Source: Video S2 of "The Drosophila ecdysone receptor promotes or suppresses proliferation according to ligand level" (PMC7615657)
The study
The authors change hormone level or remove the receptor in Drosophila larvae and in explanted wing imaginal discs, and examine growth, cell division and gene expression.

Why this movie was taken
To compare explants exposed to known hormone doses. Mid third-instar wing discs were dissected and cultured in Grace's-based medium. Five rows, labelled: A, 0 nM; B, 10 nM; C, 20 nM; D, 40 nM; E, 2000 nM 20E. Left: wider view of the disc; right: a cropped region of interest from it. Green is most probably E-Cadherin-GFP, marking cell outlines (inferred from the methods and the look of the frames). Blue spots on the right are probably cells marked by hand as mitotic, recognised by rounding (not stated for this file). Spinning-disk confocal, 60x, maximum projections, one stack every 5 min; printed clock 00:00 to 10:00 (h:min). Scale bar length not given.

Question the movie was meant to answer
How do cell division and the tissue in cultured discs behave over time at each 20E concentration?

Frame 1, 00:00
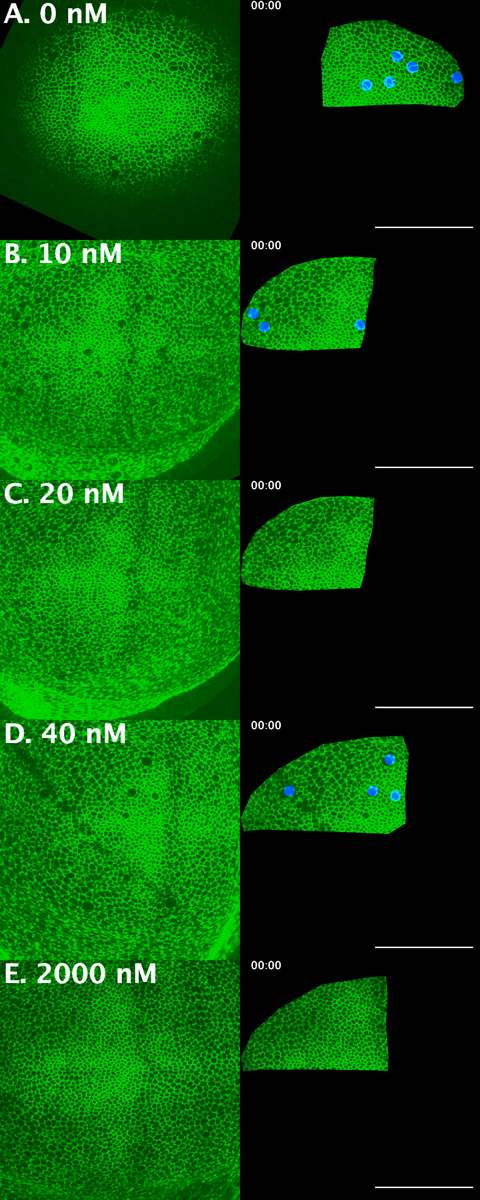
The wing pouch is a single-layered, pseudostratified epithelium whose cells are joined near their apices by adherens junctions. E-Cadherin, the probable label, outlines those apices as a continuous mesh in all five discs. Smaller, more tightly packed apices form crossing bands through the pouch centre, probably along the compartment boundaries. The cropped regions look like single pouch quadrants bordered by these bands, and each holds roughly 500 cells, so their division counts can be compared directly.

In such epithelia, nuclei move apically before division and the cell rounds up, so mitosis appears as an enlarged, round apical outline. The steroid 20E enters cells and binds EcR, which works with its partner Usp. From other work, unliganded receptor represses some targets, while hormone relieves repression and activates others. Moderate 20E supports disc growth, whereas high levels drive prepupal changes such as eversion. The dose series asks where division is sustained and where tissue remodelling takes over.

At the start, every epithelium is intact, with no visible gaps or tearing. Marked cells number five at 0 nM, three at 10, none at 20, four at 40 and none at 2000 nM. At 20 nM a few rounded apices lie outside the quadrant, but at 2000 nM none is visible anywhere in the pouch. The time each disc spent in its medium before the clock started is not stated, so this absence could be chance, the disc's recent history or a response already under way. Continued division without 20E would not yet show independence from the hormone.

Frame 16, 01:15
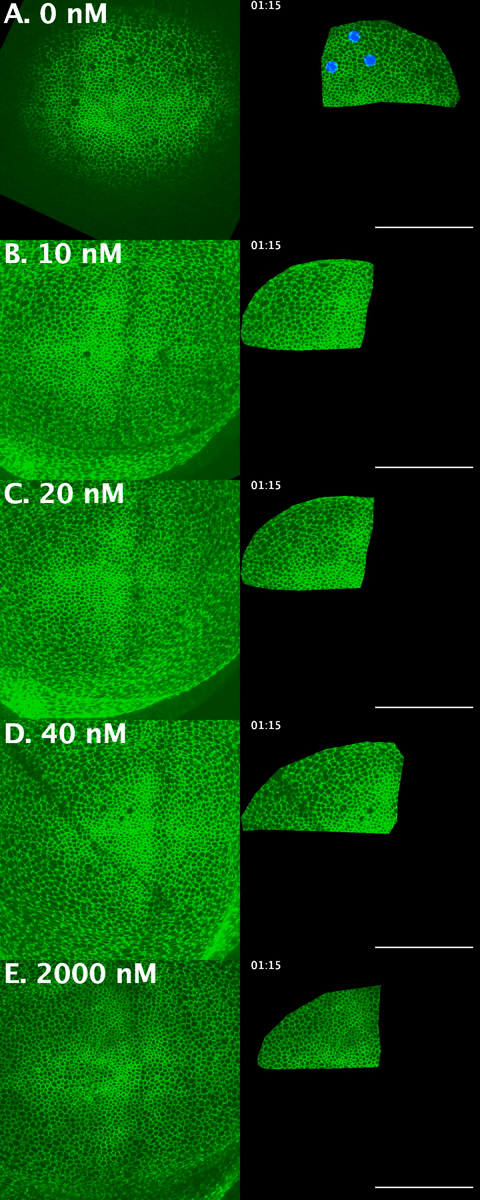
The epithelium at 2000 nM is drawing together. Its tracked quadrant loses about 14% of its width, 11% of its height and a quarter of its area, fastest in the first half hour. The apices inside become about 18% smaller, so apical contraction accounts for most of the loss, perhaps an early step toward prepupal remodelling. The rest comes from roughly a tenth fewer cells in the quadrant, so its margin is already losing cells, probably as the pouch begins to curve. EcR's early target genes respond within this time in other work, but contraction that starts with the clock could also reflect earlier exposure. The 40 nM quadrant loses about a tenth of its area; 0, 10 and 20 nM lose 5% or less.

Cells divide at 0, 10, 20 and 40 nM, with about 10, 9, 6 and 15 marked over the interval, and none at 2000 nM. The 20 nM disc, unmarked at first, does divide, supporting chance in its starting count. Nearly every mark lasts a single five-minute step, while the cell stays visibly round for about ten minutes on either side of it. A mark therefore flags one moment of a division, which explains the unmarked round apices and lets marks be added up as divisions. Division without hormone may still reflect the disc's prior exposure.

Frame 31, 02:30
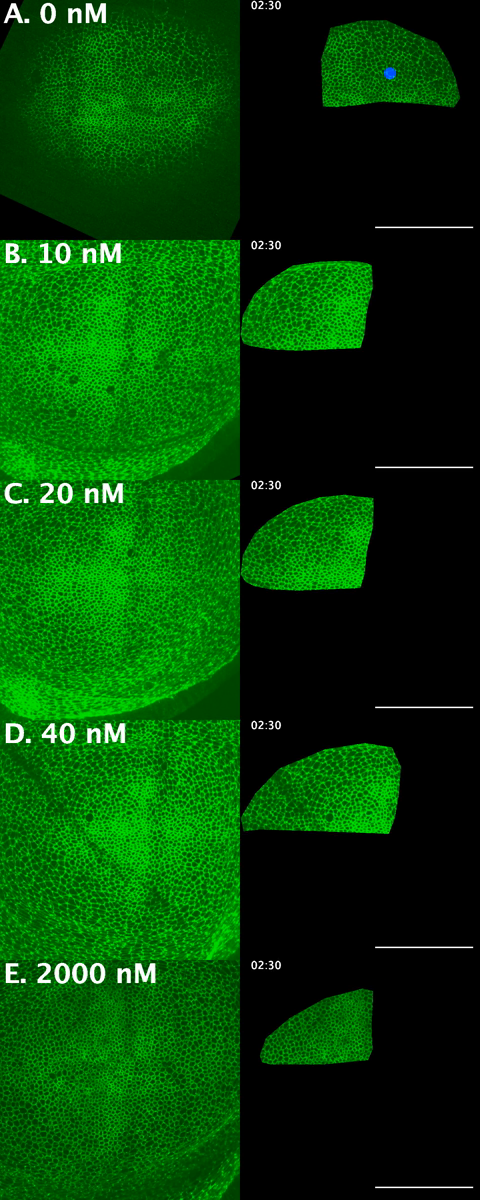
At 2000 nM the tracked quadrant keeps shrinking, but its apices have stopped contracting. It loses about 9% more in both width and height and a fifth of its area, mostly in the first half hour. Apical size inside it stays level, while about a fifth of its cells are no longer included. The apical mesh stays continuous, so tearing or wholesale cell loss is unlikely. Cells are more probably passing out of the trackable surface at the quadrant's margins as the pouch bends; the fold at the pouch edge draws inward over the same time. The 0, 10, 20 and 40 nM quadrants hold their area to within about 3%.

Division continues without added hormone and at low dose, with about 12 marked cells at 0 nM, five at 10, three at 20 and 16 at 40. The 0 nM disc therefore still divides almost as often as the 40 nM disc, as expected if its cells are still using earlier hormone exposure.

At 2000 nM I see neither marks nor enlarged, rounded apices anywhere in the pouch, although its mesh is still clear enough to show them. High hormone is probably suppressing entry into mitosis, or this disc had left the cell cycle before imaging began.

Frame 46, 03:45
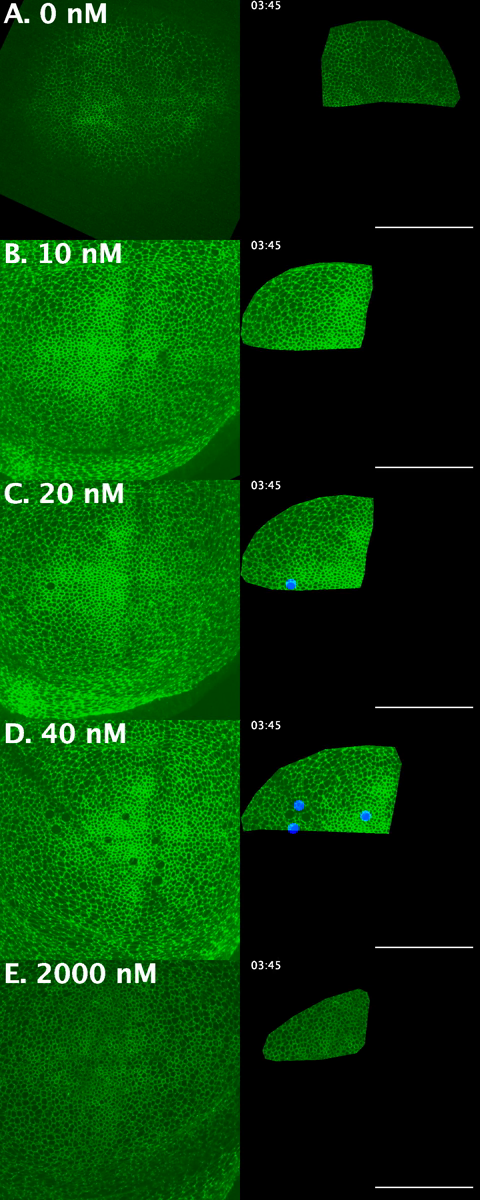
Mitosis is now far more frequent at 40 nM than elsewhere. About 24 cells are marked there at changing positions, with four at once at 03:05 and again at 03:40. Several more enlarged, round apices lie nearby in the pouch, so this is not confined to the cropped quadrant. Moderate 20E acting through EcR may be sustaining cell-cycle entry, but one disc per dose cannot separate this from disc-to-disc variation.

Division is occasional and equal at 10 and 20 nM, with five marked cells each. At 0 nM it stops, with no mark in the whole interval, after about a dozen in the one before. Its mesh has dimmed, but cell outlines are still resolved and rounded apices disappear along with the marks, so the fall is probably real. Lack of hormone is one explanation; general decline in culture is another, since explanted wing discs in other media also lose mitoses within hours (PMC4159298).

At 2000 nM the quadrant still loses about 5% in each direction and a sixth of its area. Its apices keep their size and stay connected while a further fifth of its cells drop out, so bending remains the likelier cause than contraction. I still see no mitosis. The other quadrants hold their size, so even the dividing 40 nM tissue shows no measurable growth in area.

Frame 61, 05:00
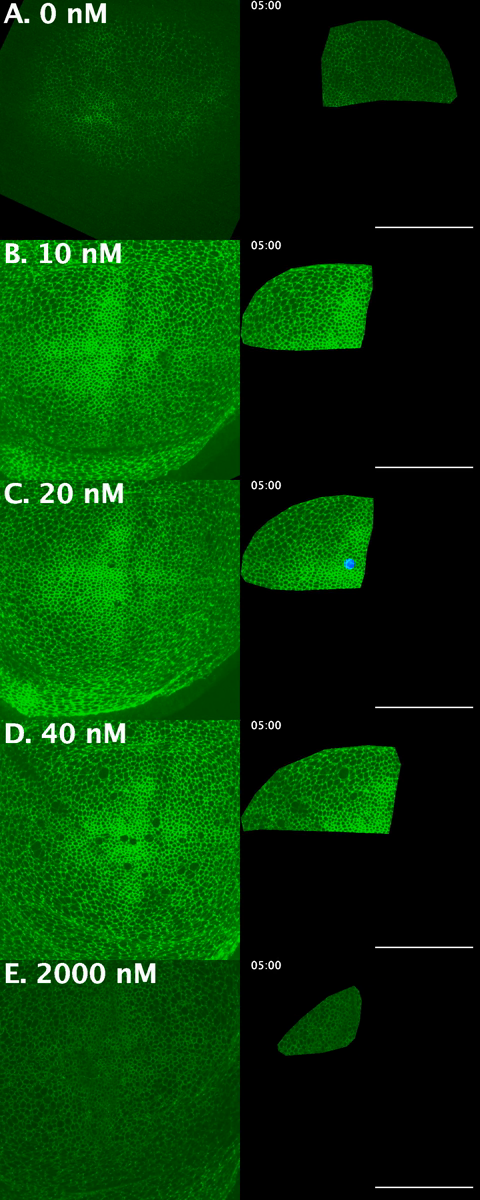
At 2000 nM the epithelium is leaving the tracked surface faster and in one direction. The quadrant loses about a fifth of its width but only about 5% of its height, and nearly two-fifths of its remaining cells drop out, faster toward the end. Uniform apical contraction does not explain this. The pouch is probably bending out of the imaging plane, as in eversion, or shortening by directional contraction or cell rearrangement. Its apices show no matching narrowing, which favours bending, though the fading mesh makes cell shape hard to judge. It stays continuous, and I see no mitosis.

Cells at 40 nM keep dividing, with about 16 marked, including three at 04:10 and five at 04:25. By 05:00 the quadrant has no mark, yet several rounded cells cluster across the pouch centre, so a single moment's count understates mitosis in the disc.

One cell divides at 0 nM at 04:10, so arrest without added hormone is not complete. One cell divides at 10 nM, at 04:30, and seven at 20 nM. These four quadrants still show no clear areal growth.

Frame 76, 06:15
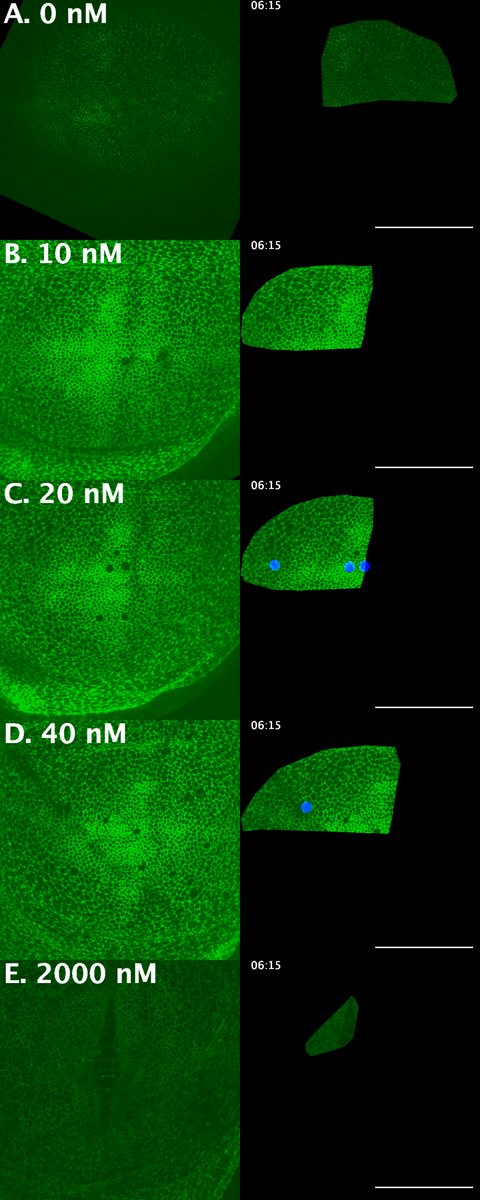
At 2000 nM the pouch is now probably folding, which strengthens the earlier case for bending. Its quadrant loses over a third of its width but only about a seventh of its height. A dark, spindle-shaped slit, faint at 06:00 and clear by 06:15, opens along the pouch midline beside that quadrant. The slit is not empty: a few outlines of much larger cells cross it. They are probably squamous peripodial cells, the layer that faces the pouch apices across the disc lumen (PMC4958983) and is normally lost under the brighter pouch mesh. The pouch surface there has therefore probably moved beyond the imaged depth, as expected if high 20E is triggering eversion, in which the pouch changes from a dome to a curved fold (PMC11637009). A tear is less likely but not excluded. Much of the recent shrinkage may be foreshortening, not apical contraction. I see no mitosis.

The 40 nM disc keeps dividing, with about 24 marked cells, including three at 05:50 and five at 06:00. At 05:40 none is marked, yet rounded cells appear elsewhere in the pouch. At 20 nM nine cells are marked, three of them at 05:20 and five from 06:05 to 06:15. One divides at 10 nM, at 05:55, and none at 0 nM, where the mesh is now very dim. These four quadrants keep their size.

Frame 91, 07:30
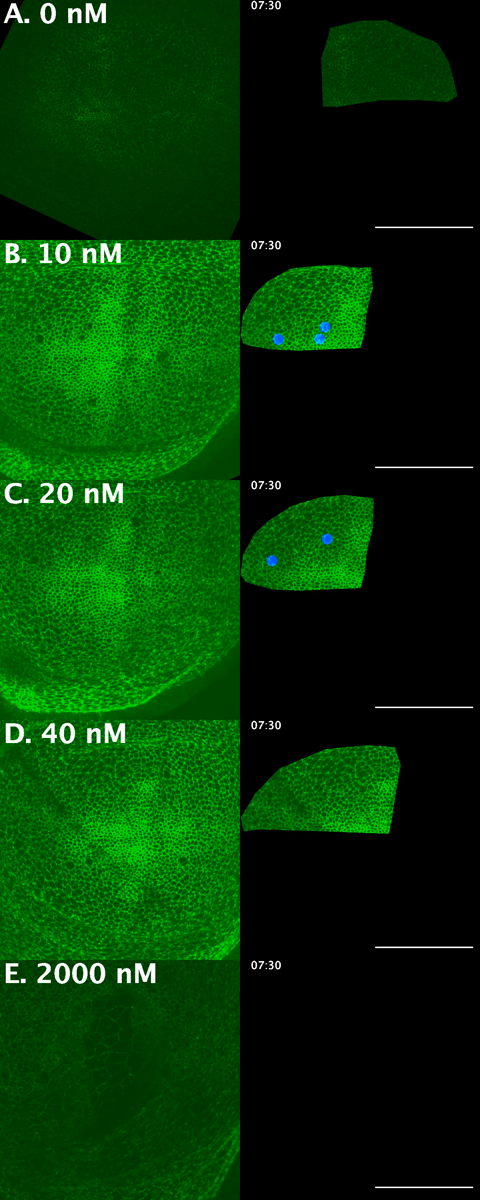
At 2000 nM the pouch keeps folding until the tracked epithelium leaves view. Its quadrant thins to a sliver by 07:20 and is gone by 07:30, while the midline slit broadens. A continuous sheet of large polygonal cells now fills much of the slit, with outlines roughly five to ten times the starting area of pouch apices, as expected for squamous peripodial epithelium. The small pouch apices end at the edges of this window, so the pouch tissue has probably turned into the fold or moved beyond the imaged depth, consistent with eversion-like movement under high 20E. The neighbouring epithelium looks continuous, which argues against tearing. I can no longer assess division in the lost quadrant.

Division at 20 nM now rises to match 40 nM, with about 17 marked cells at each dose. At 20 nM four are marked at 06:30 and three at 07:00; at 40 nM five are marked at 06:50 and two at 07:15, then none up to 07:30, although rounded cells persist elsewhere in the pouch. The rise at 20 nM comes hours after the one at 40 nM, so the lower dose may act more slowly, or this disc may simply differ. At 10 nM three cells are marked together at 07:30 after more than an hour without any, so that gap was not permanent arrest. The 0 nM mesh is too dim to exclude mitosis. These four quadrants keep their size.

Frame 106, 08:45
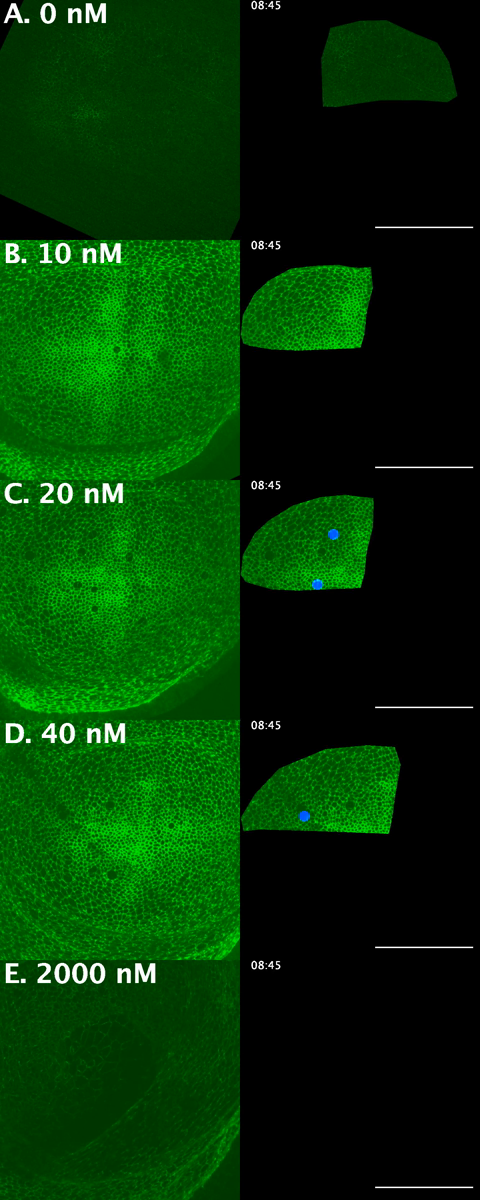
Cells at 40 nM re-enter mitosis within five minutes, with four marked at 07:35, so their silence at 07:30 was only a lull. About 21 cells are marked over the interval at shifting positions, and unmarked rounded cells lie elsewhere in the pouch. Division at 20 nM continues, with about 14 marked, including four together at 08:25 and two at 08:45, when several more round up near the pouch centre. At 10 nM the earlier trio is followed by one mark at 07:55, then none. This fits moderate 20E sustaining cell-cycle entry for nearly nine hours, but with one disc per dose the ranking stays tentative. The 0 nM mesh is too faint to judge mitosis.

These quadrants still hold their area, so division is probably partitioning existing tissue more than accompanying measurable expansion.

At 2000 nM the midline window widens into a rounded, dim basin with a curved lower border, so folding probably continues. The large, probably peripodial cells span its upper part as a connected sheet, so that layer has not visibly ruptured here. The tracked epithelium does not return to view.

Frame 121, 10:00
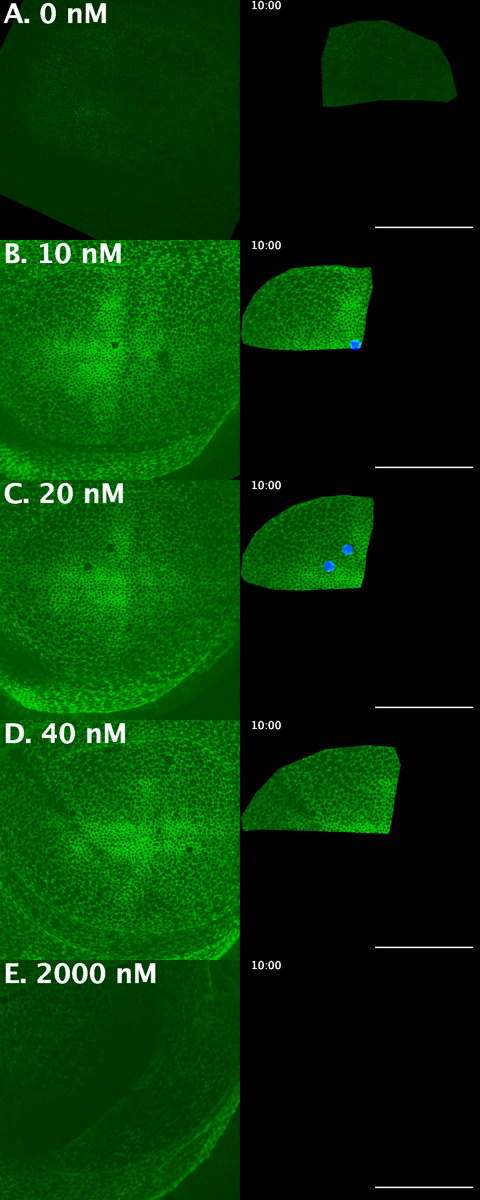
Mitosis at 40 nM subsides. Only four cells are marked, singly at 09:00, 09:05, 09:25 and 09:45, against about 21 in the interval before. A few rounded cells persist near the pouch centre and become sparse by 10:00. This is the first sustained fall at this dose and weakens the case for steady cell-cycle entry; declining explant health, a late hormone response or chance could explain it.

Cells at 20 nM still divide, with about 12 marked, including two each at 09:20, 09:30, 09:40 and 10:00, so 20 nM now exceeds 40 nM. At 10 nM four cells are marked, at 09:05, 09:30, 09:40 and 10:00. A dark, rounded spot near the pouch centre there persists across the interval, too long for a single mitosis, so not every unmarked round profile should be counted as dividing. The 0 nM mesh remains unreadable, and these four quadrants keep their area.

At 2000 nM the dim basin broadens further and curved ridges sharpen beside it, consistent with continued folding. The outlines of the large, probably peripodial cells become faint and irregular, so the state of that layer is unclear. The tracked epithelium stays out of view, so its final division state is unknown.

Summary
The wing pouch is an epithelium joined by apical adherens junctions, probably outlined here by E-Cadherin. Its cells round up at the apical surface to divide, and 20E acting through EcR–Usp can tune both division and morphogenesis. Each mark flags roughly one division, and the quadrants start with similar cell numbers, so marks can be totalled over all ten hours: about 28 at 0 nM, 32 at 10, 73 at 20, 141 at 40 and none at 2000 nM. At 0 nM, 27 of these came by 02:30 and the last at 04:10. Cells at 10 nM divided mostly early, then sporadically to 10:00. Division at 20 nM was modest until about 05:00, then rose and lasted to 10:00. Division at 40 nM was frequent until 08:45, then fell. These four quadrants showed no growth in area. At 2000 nM, apices shrank by about 18% by 01:15 and then held their size, while cells kept dropping out of the tracked quadrant. It narrowed mainly in width after 03:45, a midline slit opened by 06:15 onto much larger, probably peripodial cells, and the tracked tissue left view by 07:30, probably through eversion-like folding.

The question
The movie answers partly. Low to moderate hormone goes with continued division in a flat, stable epithelium: 40 nM has the most marks up to 06:15, the two doses are equal from then to 07:30, and only 20 nM stays active after 09:00. Very high hormone goes with no visible mitosis from the first frame and with strong deformation, shown by the shrinking quadrant at 02:30 and 05:00 and its absence at 07:30. Without added hormone, division nearly stops after 02:30 while cells are still resolved, so the fall is probably real; later fading prevents a firm claim of lasting arrest. The totals rank 40 above 20 above 10 and 0 nM for these discs, but with one disc per dose the ranking may not hold in general. Explants in other media also lose mitoses within hours (PMC4159298), so culture decline may contribute.

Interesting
1. At 2000 nM, brief apical contraction precedes loss of cells from view and directional narrowing. Contraction may come first and bending later; fairly sure of two phases, less of the cause. In other explants 400 nM 20E was used to image eversion, and cell rearrangement was the main contributor to pouch shape change (PMC11637009). Cross-sections with myosin imaging, ROCK inhibition and cell tracking in depth could separate these.

2. Division rises hours later at 20 nM than at 40 nM, and 40 nM then falls first. Dose may set when cells enter mitosis as well as how many do. The timing is clear in these two discs; the cause is a guess. Replicate discs with FUCCI and an EcR activity reporter could test it. Momentary peaks of five cells at 40 nM do not make sustained bursts, so they give little support for synchrony.

3. The junctional mesh fades strongly at both 0 and 2000 nM, losing about three-quarters of its contrast by 05:00, but little at 10–40 nM. Hormone therefore does not preserve it in a simple dose-dependent way. Bleaching, focus drift, tissue bending at 2000 nM or explant health could each contribute; confidence in any one is low. Identically imaged replicates, E-Cadherin staining, a viability dye and late 20E addition would test this.

